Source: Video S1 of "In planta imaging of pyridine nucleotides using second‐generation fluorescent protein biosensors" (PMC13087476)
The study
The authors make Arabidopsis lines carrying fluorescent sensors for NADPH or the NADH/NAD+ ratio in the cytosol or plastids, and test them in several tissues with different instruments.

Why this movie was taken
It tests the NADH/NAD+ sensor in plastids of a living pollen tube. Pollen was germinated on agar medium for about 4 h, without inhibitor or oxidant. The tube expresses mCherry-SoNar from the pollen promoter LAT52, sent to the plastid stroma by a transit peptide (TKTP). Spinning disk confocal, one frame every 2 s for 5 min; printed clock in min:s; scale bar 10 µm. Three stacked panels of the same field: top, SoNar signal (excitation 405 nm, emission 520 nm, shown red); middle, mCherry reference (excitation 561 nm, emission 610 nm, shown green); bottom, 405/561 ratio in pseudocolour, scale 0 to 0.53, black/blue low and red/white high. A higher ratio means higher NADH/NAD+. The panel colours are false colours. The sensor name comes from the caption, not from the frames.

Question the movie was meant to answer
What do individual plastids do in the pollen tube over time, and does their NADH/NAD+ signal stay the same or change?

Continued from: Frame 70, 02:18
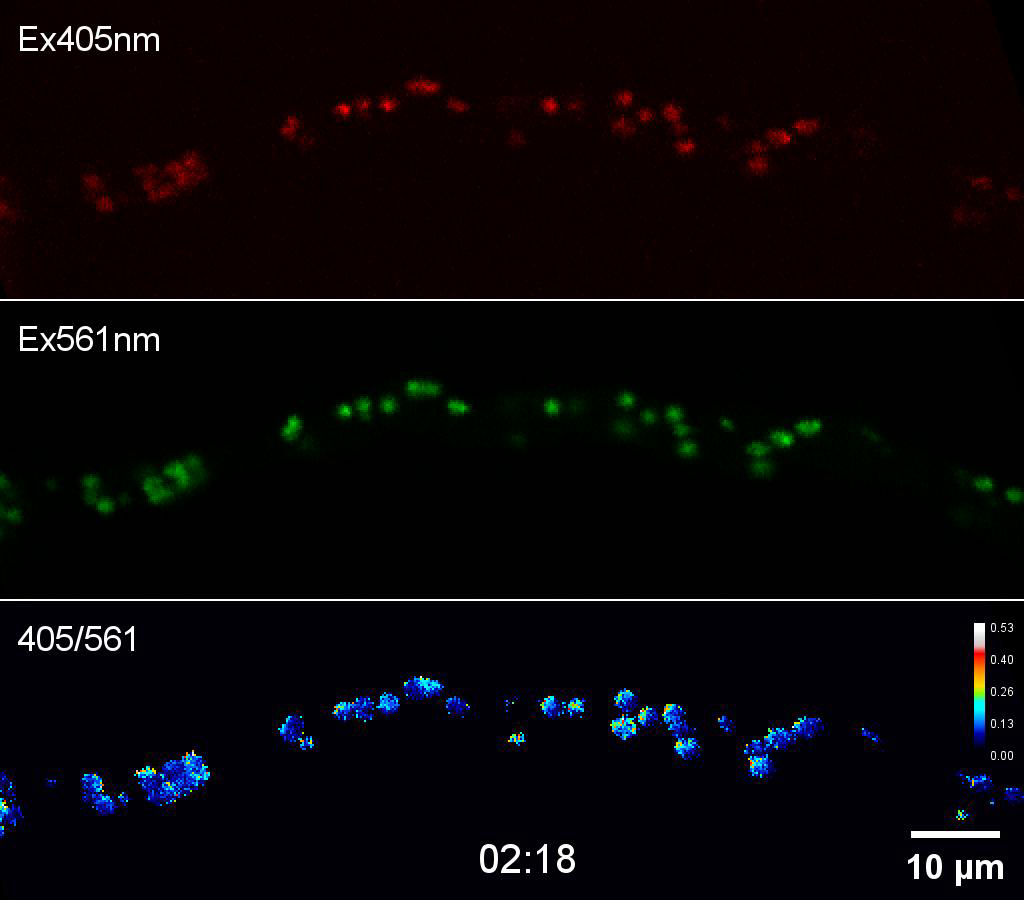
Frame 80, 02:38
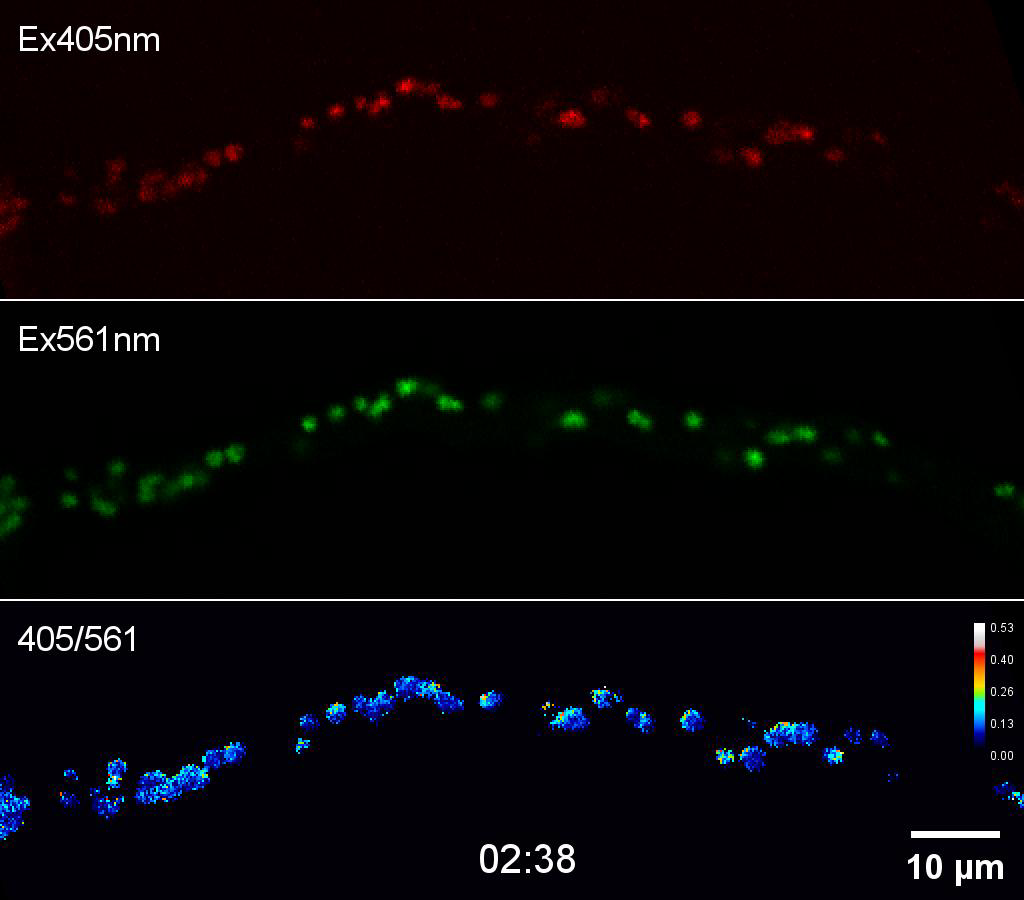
The tube runs opposed plastid traffic through the mid-tube without a jam. A well-labelled plastid advances about 9 µm at a steady 0.45 µm/s, passing side by side around 02:28 with one moving backward, then reaches slower plastids ahead. The backward plastid covers nearly 6 µm but stops by 02:34, so opposed traffic need not collide, probably where each follows its own actin cable. The fastest run so far comes from far ahead: a plastid near one flank retreats about 11 µm from 02:30 to 02:38, reaching roughly 1.7 µm/s, and slips past the nearly parked leading plastids, fitting strong myosin engagement. The rear cluster holds until about 02:28, then sends its front pair forward about 3 µm, stretching toward single file, again fitting piecemeal release.

The backward mid-tube plastid, probably the one I left unresolved at 02:18, brightens in mCherry by 02:22 and then reads mostly low while still moving, which weakens the case for higher NADH/NAD+. The fast one also reads low mid-run, when its mCherry is strongest. Further ahead, one plastid dims as it stalls and its ratio becomes patchily higher, while its neighbour brightens and falls to low. These changes favour focus or weak signal over a redox shift; well-labelled plastids otherwise stay near 0.05–0.15.

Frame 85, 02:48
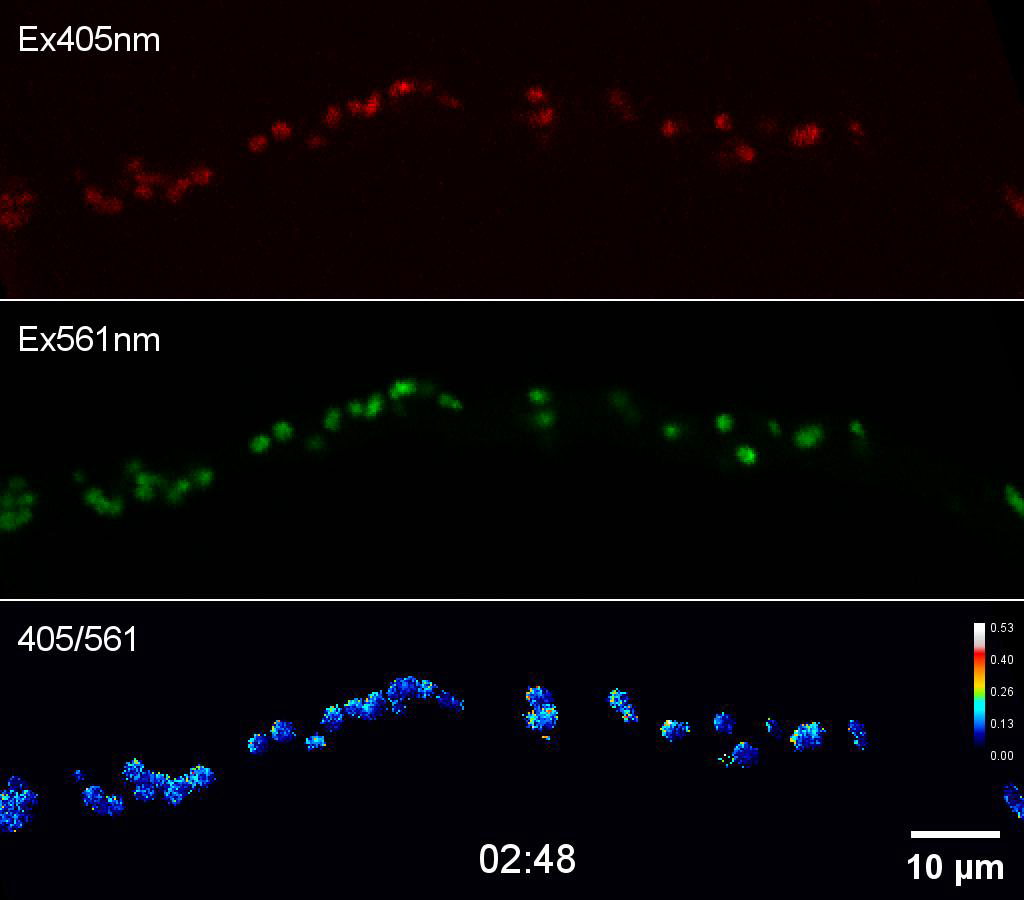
The tube passes plastids through its rear cluster like a queue. The released front pair travels another 5 µm at about 0.5 µm/s, while two stragglers advance roughly 2 µm into the cluster from behind. The pair closes on a mid-tube chain whose rear members gain 2–3 µm while its bright member stays parked, again forming a file behind a stalled leader.

Further ahead, one plastid advances steadily about 5 µm as its well-labelled neighbour reverses about 3 µm, and they end side by side. Two more move forward 3–4 µm, one waiting until about 02:42, fitting intermittent myosin traction. The fast backward plastid of the last note covers over 2 µm more in 2 s and then merges with the leading group, where I lose it.

The reversing plastid reads patchily higher as its mCherry dims, so weak or defocused signal remains the simpler explanation, though a small NADH/NAD+ rise is not excluded. The bright parked plastids stay low, again showing no common redox shift.

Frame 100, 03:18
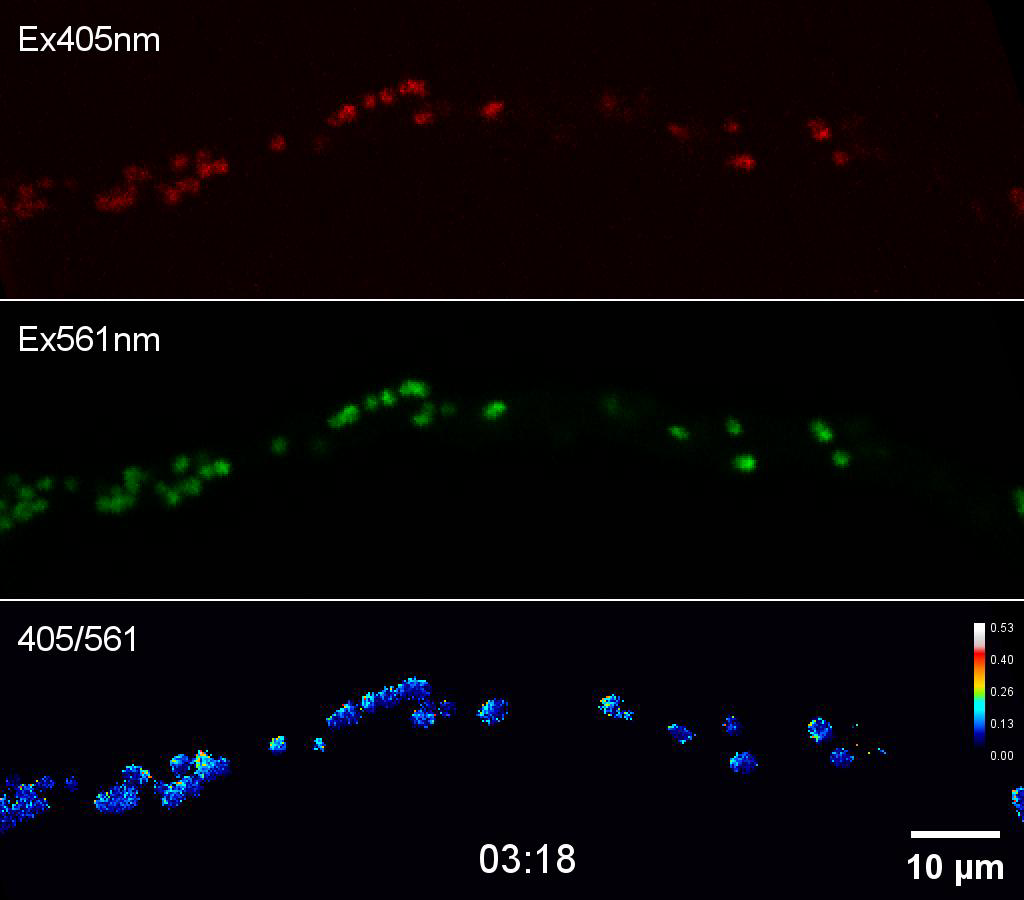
The tube completes the queue forming at the last note: the released rear pair advances about 8 µm in 30 s, averaging roughly 0.3 µm/s as it closes up behind the mid-tube chain, whose bright leader stays nearly parked. The plastid beyond that leader barely moves until about 03:08, then pulls away, so again traction seems to be gained one plastid at a time. A dim plastid leaves the chain's rear backward at about 0.6 µm/s. Another dim one appears to run backward about 20 µm from 03:00, at roughly 1 µm/s, passing the plastid that pulls away and reaching the chain's front; it is hard to separate from a faint neighbour around 03:06–03:10.

Further ahead, two neighbouring plastids part. One fades as it retreats; the other runs forward about 16 µm at 0.3–0.9 µm/s, following another forward mover. This long but uneven run fits sustained myosin transport, probably on one actin bundle. A bright plastid on the other flank stays parked.

The runner's ratio falls from about 0.10 to 0.05 while well labelled, a drift that focus could explain but that leaves a small NADH/NAD+ change possible. The long backward runner falls from patchily high to about 0.09 as its mCherry strengthens, still moving, which favours weak signal over a direction effect.

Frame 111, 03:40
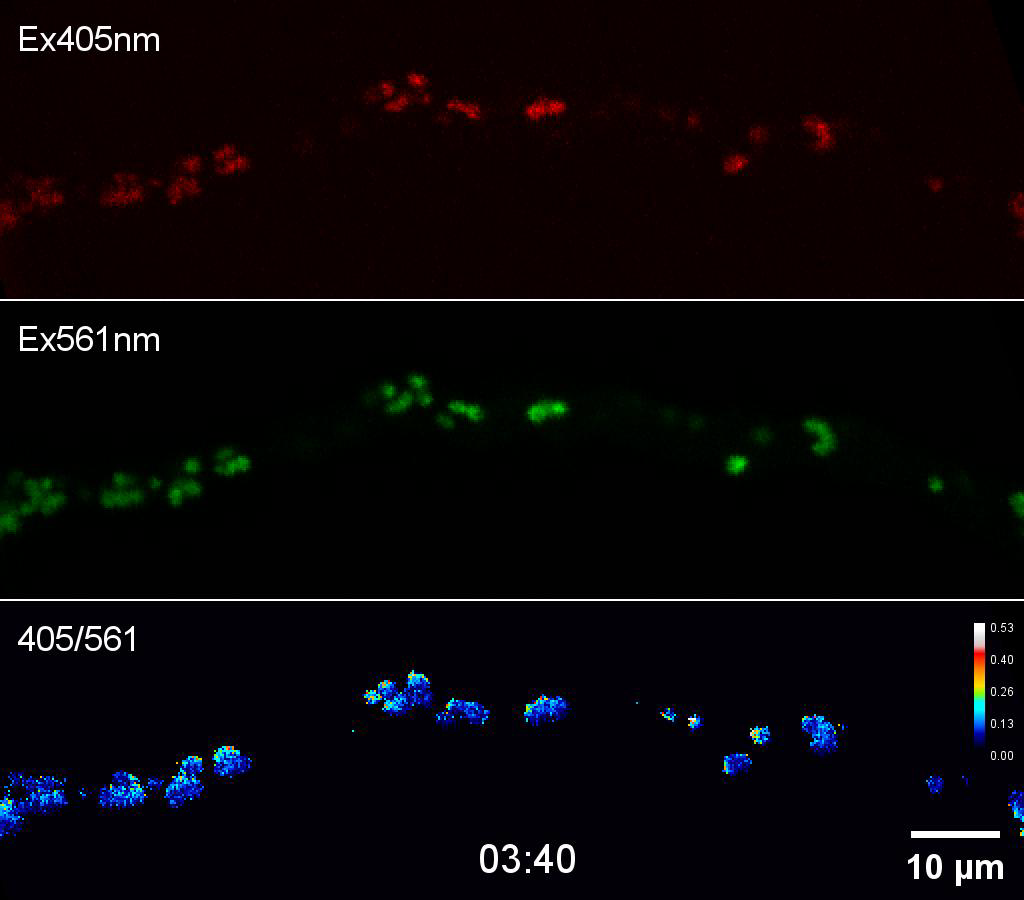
The tube collapses the mid-tube file into a clump, then starts releasing it from the front. The followers close up about 5 µm by 03:28 while the front is slow, so crowding alone can turn a file into a jam; by 03:40 two or three front plastids have edged clear. The plastid that pulled away earlier gains about 7 µm but unevenly, and one following at about 0.4 µm/s catches it. The two dim plastids behind the chain stall and fade out.

Further ahead, the long forward runner pauses for about 4 s beside the parked bright plastid, then resumes at up to 1 µm/s and joins the leading group, some 14 µm on from its last position. A stalled neighbour is thus no barrier when the runner keeps its own track.

A plastid enters moving backward at about 0.6 µm/s. Its ratio is patchy at first but low by 03:36–03:40 as its mCherry strengthens, still at speed, which argues that backward transport does not itself raise NADH/NAD+. A forward mover does the opposite, reading higher as it dims and staying so after stalling. The long runner reads low, near 0.05, even when dim, so dimness can go with low values too. One plastid atop the front of the rear group keeps a modestly raised ratio with clear 405 signal; overlapping neighbours may explain it, but a real difference remains possible.

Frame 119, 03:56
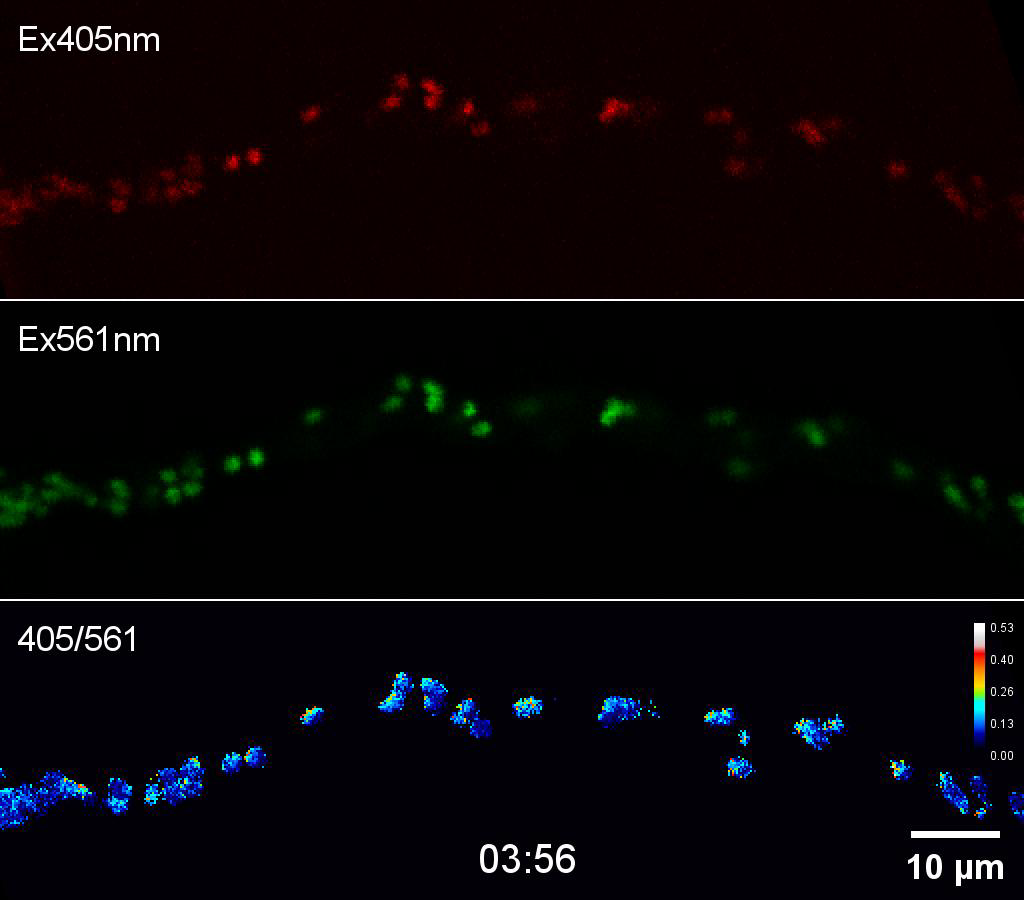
The tube now drains its clumps from the front across the whole field. The modestly raised plastid atop the rear group leaves it and runs about 8 µm in 10 s (0.8 µm/s), while two clump-mates follow at only about 0.25 µm/s. The mid-tube clump opens into two pairs with a single plastid ahead, and the bright pair beyond pulls away steadily at about 0.5 µm/s. Between them, one plastid sprints nearly 4 µm by 03:46 and then stalls for 10 s, fitting intermittent myosin traction. Far ahead, new plastids enter moving backward.

The rear runner still reads patchily high once alone, so overlap with neighbours, my earlier suggestion, no longer explains it well. It is dim, and fast now, so slightly higher NADH/NAD+ is possible but unproven. A bright plastid further ahead dims almost in place from about 03:50 as its ratio becomes patchily higher, supporting focus or weak signal as a cause without transport. The stalled sprinter and the bright pair stay mostly low.

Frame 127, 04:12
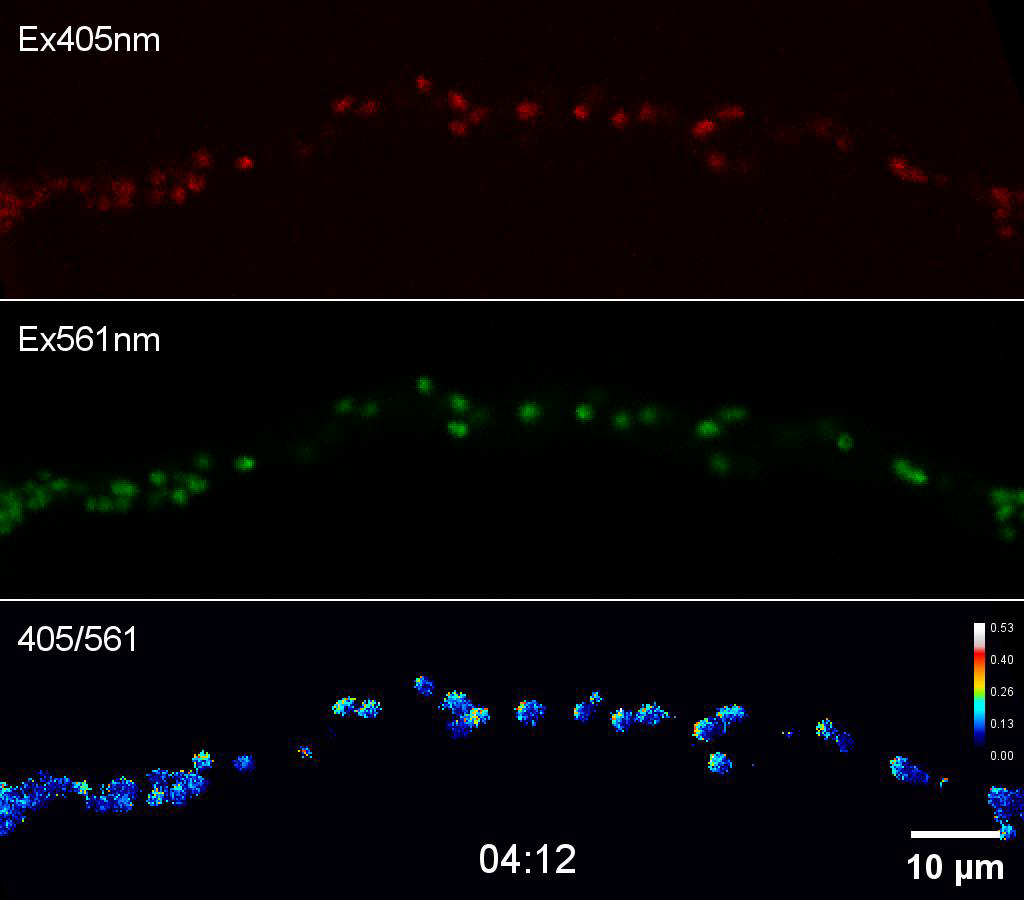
The tube empties its mid-tube clumps by launching plastids forward in succession. One runs about 13 µm in 16 s, at nearly 1 µm/s before slowing. A neighbour follows about 10 µm along a similar path, consistent with a shared actin track. The clump ahead also releases its front plastid, which travels roughly 9 µm to a nearly parked one. Beside the launch site, however, a well-labelled plastid slips back about 2.5 µm, so release does not mobilise a whole group in one direction; traction is probably set plastid by plastid.

The rear runner slows to about 0.2 µm/s and ends beside a retreating plastid, a small convergence. It still reads patchily higher, about 0.10–0.16, so motion between exposures no longer explains it well, but it remains dim. The plastid behind it supplies a caution: it climbs from about 0.07 at 03:56 to a similar level, near 0.14, as its mCherry fades, so fading alone can imitate the runner's higher ratio. The retreating bright plastid and most sprinters stay mostly low, so no common NADH/NAD+ shift accompanies this dispersal.

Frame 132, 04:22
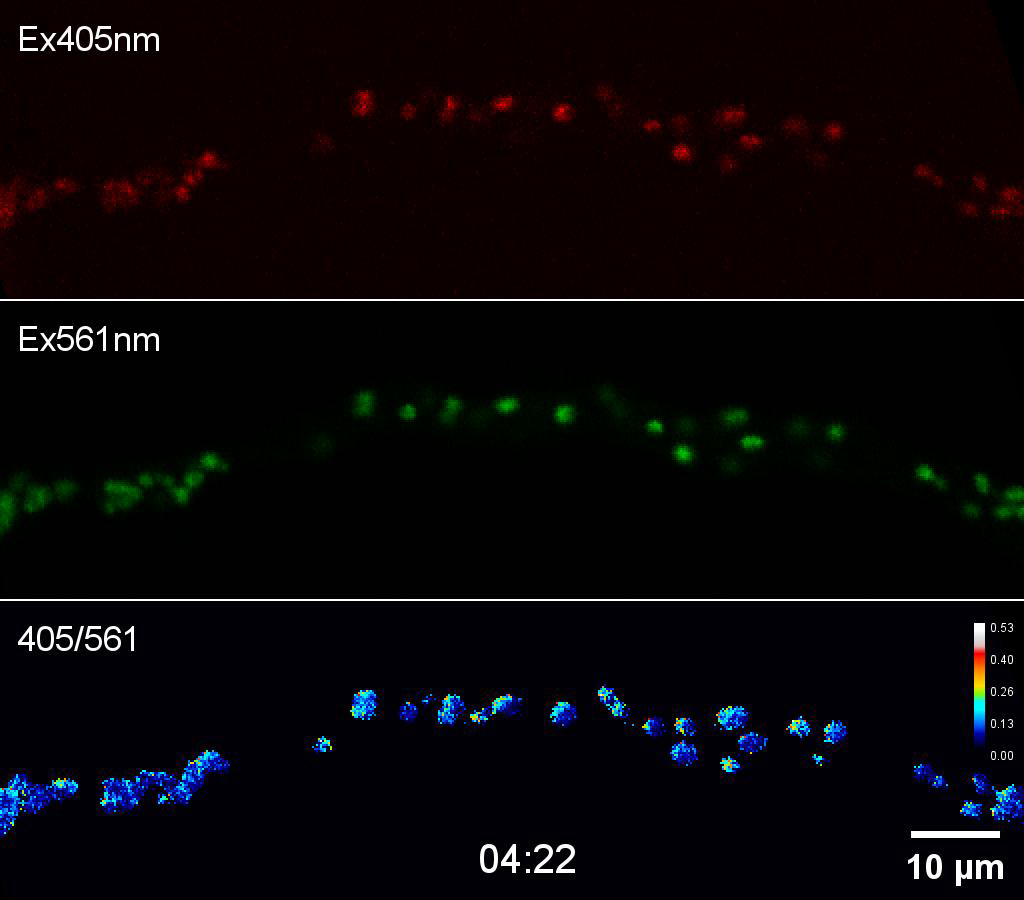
The tube spreads its mid-tube plastids into a loose single file by running neighbours in opposite directions. The well-labelled plastid that had begun slipping back now sustains a retreat of nearly 6 µm at about 0.55 µm/s, passing within 2–3 µm of one creeping forward. Its former neighbour advances about 5 µm, and a plastid further ahead runs about 8 µm at 0.8 µm/s. Passing without collision again fits separate actin cables, though actin is unseen. Behind, the slow rear runner and the plastid it converged with overlap by 04:16 and stay put, while a lone plastid backs toward the rear cluster.

The backward runner stays low in ratio throughout. A second plastid, ahead, starts dim and patchily high, then backs about 4 µm as its mCherry brightens and its ratio falls to low. Together they argue that backward transport does not raise NADH/NAD+. The rear runner can no longer be read separately, so its possible small difference remains unresolved.

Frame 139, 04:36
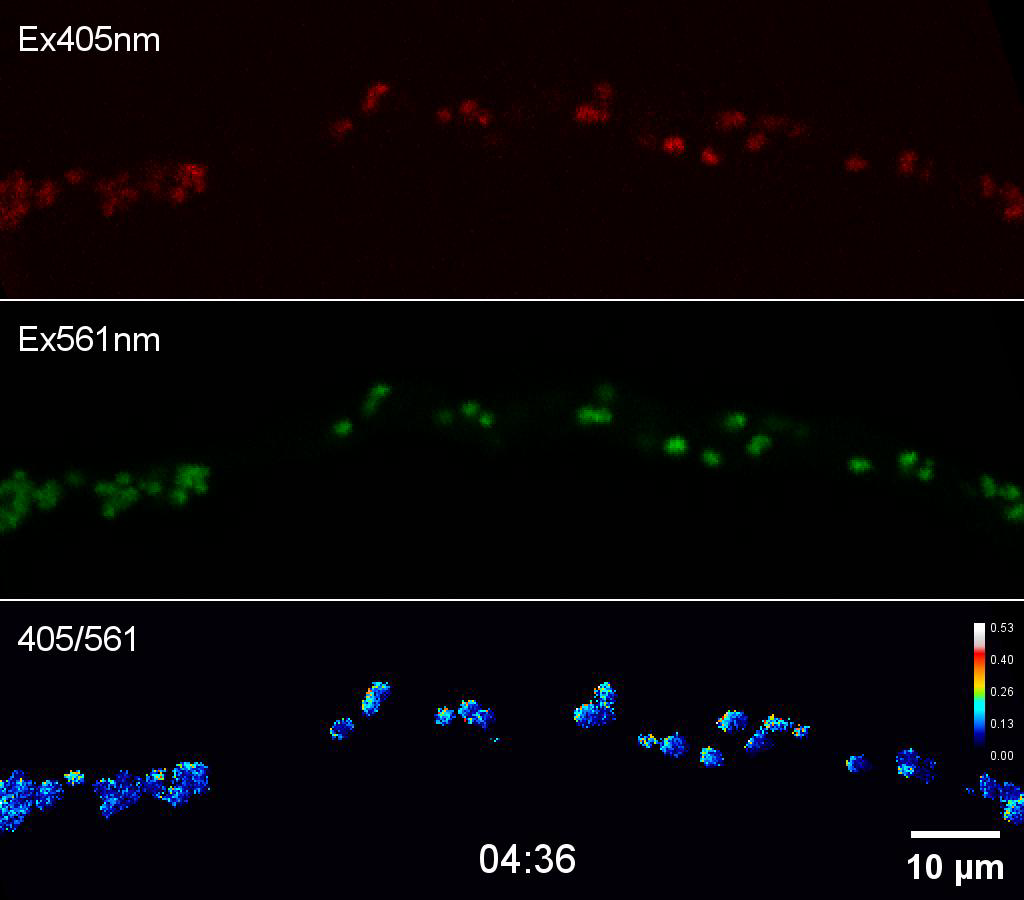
The tube sends two mid-tube plastids forward along nearly the same path. The leader runs about 12 µm and its follower about 11 µm, both at roughly 0.8 µm/s, and the follower ends about where the leader began. Matched speed and path fit sustained myosin pulling on one actin bundle, though neither is labelled. The follower passes a bright plastid that hardly moves, and the leader passes two retreating dim ones, so being near moving traffic does not mobilise a plastid. Behind, another runs about 9 µm and jams against its neighbour beside a parked dim plastid. The backward runner of the last note retreats at least 5 µm more, then nears a dim one creeping forward, where identities blur.

Both runners stay low in ratio. One slow backward plastid falls from patchily high to low as its mCherry brightens; another, low at first, reads higher as it retreats and fades. These opposite changes again favour focus or weak signal over an NADH/NAD+ shift.

